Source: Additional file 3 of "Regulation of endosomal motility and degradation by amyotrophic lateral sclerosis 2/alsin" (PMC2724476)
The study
The authors culture hippocampal neurons from newborn wild-type mice and mice lacking alsin (ALS2 knockout), a putative activator of the small GTPase Rab5, and use GFP-tagged Rab5 to follow early endosomes in living neurons.

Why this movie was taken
It is a comparison condition. The neuron is wild-type and transfected with GFP-Rab5Q (Rab5A-Q79L), a constitutively active form of Rab5. Other movies show ordinary GFP-Rab5 in wild-type and knockout neurons. Single greyscale panel of GFP fluorescence; bright signal is GFP-Rab5Q, which labels Rab5-positive endosomes. Wide-field DeltaVision imaging, 60x water objective. The field is a narrow strip, probably along a dendrite, though the caption does not say so. The movie has 151 frames; the paper says each recording covers 5 min, but also gives 150 time points at 1 s intervals, so the frame interval is uncertain (about 1 or 2 s). The white line at upper right is probably the 10 µm scale bar stated for Additional file 1.

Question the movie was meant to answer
How do Rab5Q-positive endosomes in a wild-type neuron behave over time, in position, size and movement?

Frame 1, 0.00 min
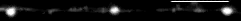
Rab5 is the small GTPase that gives early endosomes their identity. In its GTP-bound form it sits on the membrane and recruits tethers such as EEA1 and the PI3-kinase Vps34, which drive fusion of incoming endocytic vesicles, while GTP hydrolysis releases it and limits that fusion. Alsin is thought to promote the GTP-loading step. The Q79L mutation blocks hydrolysis, so this wild-type neuron carries a Rab5 that stays active whatever its exchange factors do. In other cells this mutant produces swollen early endosomes by excess homotypic fusion. The movie asks whether such endosomes still travel along microtubules, fuse or change size.

At the start, the neurite, probably a dendrite, has concentrated GFP-Rab5Q in three large compartments. If the bar is 10 µm, they are about 1.5–1.8 µm long along the neurite, 1.1–1.3 µm wide and 18–19 µm apart, far larger than typical early endosomes of a few hundred nanometres, although wide-field blur and saturation inflate the estimate. Enlargement by fusion is the likely cause, but tight clusters of smaller endosomes would look similar: the close-up shows a filled, slightly uneven body with no resolvable lumen. Between them, faint patches mark weakly labelled Rab5Q, either small endosomes or a cytosolic pool. Two side extensions carry weak Rab5Q near the scale bar: a short inner one, nearer the middle compartment, and an outer one that reaches the edge of the recorded strip. They could be spines, filopodia or a crossing process. One frame cannot yet show which structures are mobile.

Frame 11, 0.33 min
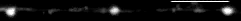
The three large Rab5Q compartments are parked: over this interval (20 s, or about 10 s at the shorter frame spacing) each keeps its place in the neurite and its size. Motor-driven endosomes in other cells often run at around 0.5–1 µm/s, so even a brief sustained run would have carried one several micrometres along the process. The shifting outline of the compartment in the close-up comes and goes between neighbouring frames, so it is not evidence of budding or fusion.

The weakly labelled patches between them also hold their positions, and none visibly travels into a large body. That suits stationary small endosomes or cytosolic GFP-Rab5Q filling thicker parts of the neurite better than vesicles in transit, though dim, fast carriers could escape detection. Active Rab5 alone is therefore not producing visible transport here. The large compartments may be tethered, held by opposing motors, or simply too big for the narrow neurite; the movie cannot yet separate these, and a longer pause between runs remains possible.

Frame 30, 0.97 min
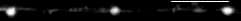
The three large Rab5Q compartments stay parked through another 38 s (about 19 s at the shorter frame spacing), with no drift or back-and-forth excursion beyond flicker. A short pause between runs now looks less likely. Opposing motors often make an endosome jitter along its track, so the absence of visible excursions leans toward tethering or confinement by the narrow neurite, though sub-pixel jitter would not show.

The compartments also neither swell, split nor approach one another. If Rab5Q-driven fusion built them, it probably did so mostly before recording; any continuing fusion is too slow, or too well balanced by membrane loss, to change their size. Their near-saturated signal would hide the arrival of a small vesicle. The weakly labelled patches between them keep the same arrangement, and no carrier visibly crosses the gaps, so the neurite shows no detectable delivery into the large bodies.

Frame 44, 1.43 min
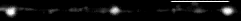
One side extension of the neurite is losing Rab5Q while the large compartments stay parked. Over these 28 s (about 14 s at the shorter frame spacing) the short inner extension near the scale bar drops from about four-fifths to three-fifths of its starting signal, fading first at its tip, while the outer extension and the shaft patches change by only a few per cent. The extension may be retracting, exchanging Rab5Q with the shaft, or tilting out of the focal plane; the weak signal is cut off near black, which exaggerates any loss. The other weak patches keep their outlines, which suggests that they follow fixed neurite structure or mark anchored endosomes rather than a stream of carriers.

All three large compartments keep their size and spacing, and the changing edge of the one nearest the scale bar reverses from frame to frame, so it shows no budding or fusion.

The large bodies also keep a strong signal; the middle one alone is measurably dimmer, by a few per cent here, which bleaching could explain. That fits a Rab5 that stays on its membrane: without GTP hydrolysis, little Rab5-GDP forms for GDI to extract, and in neuroblastoma cells GFP-Rab5 Q79L recovers very slowly after bleaching (PMC4721948). It does not prove slow exchange here, because balanced loss and gain would look the same and near-saturation would hide small changes.

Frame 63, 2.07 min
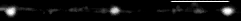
Both side extensions of the neurite lose Rab5Q while the large compartments stay parked. Over these 38 s (about 19 s at the shorter frame spacing) the inner extension falls from about 60% to 40% of its starting signal and the outer one from about 85% to 70%, while the nearby shaft patches barely dim. A loss this local is hard to explain by bleaching alone. Retraction, Rab5Q moving back into the shaft, or the extensions leaving the focal plane remain possible.

The three large compartments hold their places and sizes, and none has shifted by even a few tenths of a micrometre since the start, so any net drift is below roughly 5 nm/s, about a hundredfold slower than typical motor-driven runs. The stretch of neurite between the middle and scale-bar-side compartments bends sideways by less than 0.1 µm, which is movement of the process rather than endosome transport. Anchoring or confinement of the bodies is again favoured.

In the close-up, the brightest spots within one compartment rearrange from frame to frame without a consistent direction, which is noise near saturation rather than vesicles mixing. No part separates, so whether it is one fused endosome or a tight cluster, it stays cohesive; EEA1-type tethers could do this. With no endosome moving in view, the movie cannot show whether Rab5Q specifically immobilised its endosomes or whether transport in this neurite is generally quiet.

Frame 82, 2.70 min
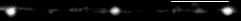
The neurite bends slightly and carries its middle Rab5Q compartment with it. Over these 38 s (about 19 s at the shorter frame spacing) that body and the weak patch beside it shift sideways together by about 0.05 µm, so the body rides with the process instead of moving through it. All three compartments remain parked relative to the neurite and keep their size, and the close-up compartment only flickers, neither shedding nor gaining a distinct vesicle. The two side extensions continue to dim, the outer one to about 60% of its starting signal.

The bodies' fit in the neurite bears on why they stay put. Each is roughly three times wider than the thin Rab5Q strands beside it, and the one farthest from the scale bar sits slightly to one side of its strand, as if bulging from the shaft. If those strands mark the neurite's full width, the compartments probably occupy varicosity-like swellings and would have to squeeze or deform to leave, which supports confinement. The strands may instead be narrow endosomal tubules inside a wider, unlabelled shaft, in which case tethering remains the better explanation. A membrane or microtubule label would be needed to decide.

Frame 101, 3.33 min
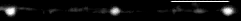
The large Rab5Q compartments stay parked at constant size while weak signal along the neurite fades. Over these 38 s (about 19 s at the shorter frame spacing) the outer side extension falls to about half of its starting signal and the inner one to about a quarter. The shaft patches have slowly lost about a quarter since the start, a steady trend that exceeds the flicker and is probably mostly bleaching; the extensions' greater loss needs a local cause as well. The close-up compartment's uneven edge shifts back and forth between frames without shedding or gaining a vesicle, and the patches keep their places.

The persistence of all three large bodies is becoming informative about maturation. In HeLa cells, an early endosome exchanges Rab5 for Rab7 within about 4 min of starting to convert (PMC8635980). None of these compartments has lost its Rab5 signal in the 3.3 min watched so far (about 1.7 min at the shorter spacing). Conversion normally uses GTP hydrolysis so that GDI can extract Rab5 (PMC12203935), and locked, GTP-bound Rab5 would probably resist that removal, holding them in an early-endosome state. Three compartments watched briefly are weak evidence, though: near-saturation would hide a partial loss, and Rab7 is unlabelled.

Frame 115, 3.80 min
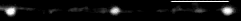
The neurite's middle stretch bends back and again carries its Rab5Q compartment with it. Over these 28 s (about 14 s at the shorter frame spacing) the middle body and the strand beyond it return by about 0.06 µm together, which supports a body held within the process. All three compartments stay parked at constant size. The one nearest the scale bar wavers by a fraction of its width and returns, so it has not started a run, and its uneven edge sheds or gains no distinct vesicle. The weak patches keep their places and go on dimming slowly; the outer side extension falls a little further, while the inner one has stopped fading.

Such lasting stillness leaves room for explanations other than tethered or confined endosomes. Overexpressed GFP-Rab5Q could have collected in immobile aggregates, or the neurite could be beaded and stressed, with transport failing generally. The known fusion activity of this mutant still makes enlarged endosomes the likelier reading, but shape and position alone cannot prove it. An internalised cargo such as transferrin inside these bodies, or moving mitochondria in the same neurite, would help separate the possibilities.

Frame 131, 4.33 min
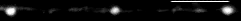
The neuron's large Rab5Q compartments did not visibly change over these 32 s (about 16 s at the shorter frame spacing). All three stay parked, with outlines constant to within a few per cent in diameter. The one nearest the scale bar shows shifting bright spots and edge bumps that do not persist, so no vesicle detectably joins or leaves it. The weak patches hold their places but keep dimming, and the outer side extension is now below two-fifths of its starting signal. No bright packet leaves that extension for the shaft, so if its Rab5Q is draining away, it does so diffusely or in carriers too dim to see.

This stillness suggests a limit on further growth. Homotypic fusion needs membranes to touch as well as active Rab5, and these compartments remain 18–19 µm apart with no visible traffic between them. If they are endosomes, they cannot fuse with one another while parked, so any growth would depend on small vesicles arriving locally, below detection here. Encounters, rather than Rab5 activation, may therefore now be limiting. That remains a guess, because a labelled endocytic cargo would be needed to show whether these bodies still receive membrane.

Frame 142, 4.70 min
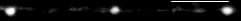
The neuron's Rab5Q compartments did not visibly change over these 22 s (about 11 s at the shorter frame spacing). All three stay parked at constant size, and the weak patches hold their places. The middle compartment shifts sideways by about 0.05 µm while the other two do not follow it, so the neurite is flexing locally rather than the whole field moving, and none of this is transport. The edge bumps in the close-up again fail to persist.

The stillness is notable because, in other cells, active Rab5 promotes endosome motility as well as fusion: through Vps34 it helps recruit the kinesin KIF16B (PMC6163544). Neurons seem to tolerate less of it. In cultured cortical neurons, Rab5 overactivation enlarges endosomes, slows them and leaves more of them stationary for over 250 s, with Rab5 Q79L giving a strong effect (PMC4721948). The parked bodies here fit that pattern. If they are endosomes, having active Rab5 is evidently not enough to move them. Size, tethering or opposing motors may override the motor recruitment, or the motors may be absent in this neurite. Without a motor or PI3P marker, the movie cannot choose between these.

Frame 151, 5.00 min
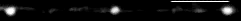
The neuron's Rab5Q compartments did not visibly change over these last 18 s (about 9 s at the shorter frame spacing). All three stay parked at constant size, the edge of the one farthest from the scale bar only flickers, and the weak patches hold their places, with both side extensions now at about a third of their starting signal.

Across the whole recording, then, this wild-type neurite shows three enlarged Rab5Q-positive bodies that neither travel, fuse nor divide detectably. The middle one ends about a tenth dimmer, most of that lost in the first two minutes, and none loses its label abruptly. The simplest reading is that locked-active Rab5 had already built large endosomes by fusion, and that these are now anchored or too bulky to move; the fusion itself was never seen.

The comparison movies sharpen this. With ordinary GFP-Rab5, a wild-type neurite carries an endosome about 25 µm along the process in about 50 frames, so travel is readily seen under this imaging. An alsin-knockout neurite holds large, nearly stationary bodies even without Rab5Q. Locked-on Rab5 and loss of a Rab5 activator therefore look alike here rather than opposite. Perhaps endosomes need Rab5 to cycle, not merely to be active or inactive, in order to move, but that is a guess from one example of each.

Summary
Rab5-GTP marks early endosomes and recruits effectors that tether and fuse incoming vesicles; GTP hydrolysis ends this activity. The Q79L mutation blocks hydrolysis, so Rab5Q should stay active on membranes, and in other cells it produces swollen endosomes. In this wild-type neurite, GFP-Rab5Q was already concentrated in three large bodies at 0.00 min, about 1.5–1.8 µm long, 1.1–1.3 µm wide and 18–19 µm apart if the bar is 10 µm. All three remained parked at 1.43, 2.70, 4.33 and 5.00 min (about half these times if frames are 1 s apart), without detectable growth, shrinkage, fusion, division or abrupt loss of label. Sideways shifts of 0.15 µm or less came from the neurite bending: the middle body moved out and back with the strand beside it. Weakly labelled patches held their places but slowly dimmed by about a third, probably mostly by bleaching, and two side extensions lost about two-thirds of their signal. No carrier visibly crossed the gaps. Fusion probably built the bodies before recording, and tethering or a tight fit in the neurite may hold them, but the movie shows neither process. Clusters or aggregates remain possible.

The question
Over the recording, Rab5Q-positive bodies in this wild-type neurite were large, stationary and nearly constant in size. The movie answers clearly for position and directed movement of the three large bodies: the frames at 0.00, 1.43, 2.70, 4.33 and 5.00 min show the same arrangement, with no run and no net drift beyond about 0.1 µm. In the comparison movie of ordinary GFP-Rab5 in a wild-type neurite, an endosome travels about 25 µm, so the stillness here is not a limit of the imaging. It fits cultured cortical neurons, where Rab5 Q79L enlarges and stalls endosomes (PMC4721948). Size is answered only partly, because blur and near-saturation inflate the diameter and could hide small changes or arriving vesicles. Carriers much dimmer than a tenth of a large body could also escape detection. The movie does not show how the bodies formed, or that Rab5Q caused their size or stillness; an alsin-knockout neurite with ordinary GFP-Rab5 also holds large, nearly stationary bodies, and more neurites of each kind are needed.

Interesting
1. Two side extensions near the scale bar lose Rab5Q far faster than the shaft: the inner one falls to about a quarter of its starting signal by 3.33 min, and the outer one to about a third by 5.00 min. I am confident of the local loss, unsure of the cause: retraction, Rab5Q leaving for the shaft, or drift out of focus. A membrane or cytosolic fill imaged in several focal planes would separate these.

2. The large bodies are much wider than the strands beside them, the one farthest from the scale bar sits off-axis, and the middle one moves only as its neurite bends. They could occupy varicosities that confine them. Confidence is low to moderate, since the strands may not mark the neurite's full width. Membrane labelling or correlative electron microscopy would test this and distinguish endosomes from clusters or aggregates.

3. None of the bodies abruptly loses Rab5Q, as an endosome converting to Rab7 might. Locked-active Rab5 may stall maturation, but confidence is low with three bodies and a few minutes. Longer imaging with labelled Rab7 and internalised cargo, alongside ordinary Rab5, would test it.

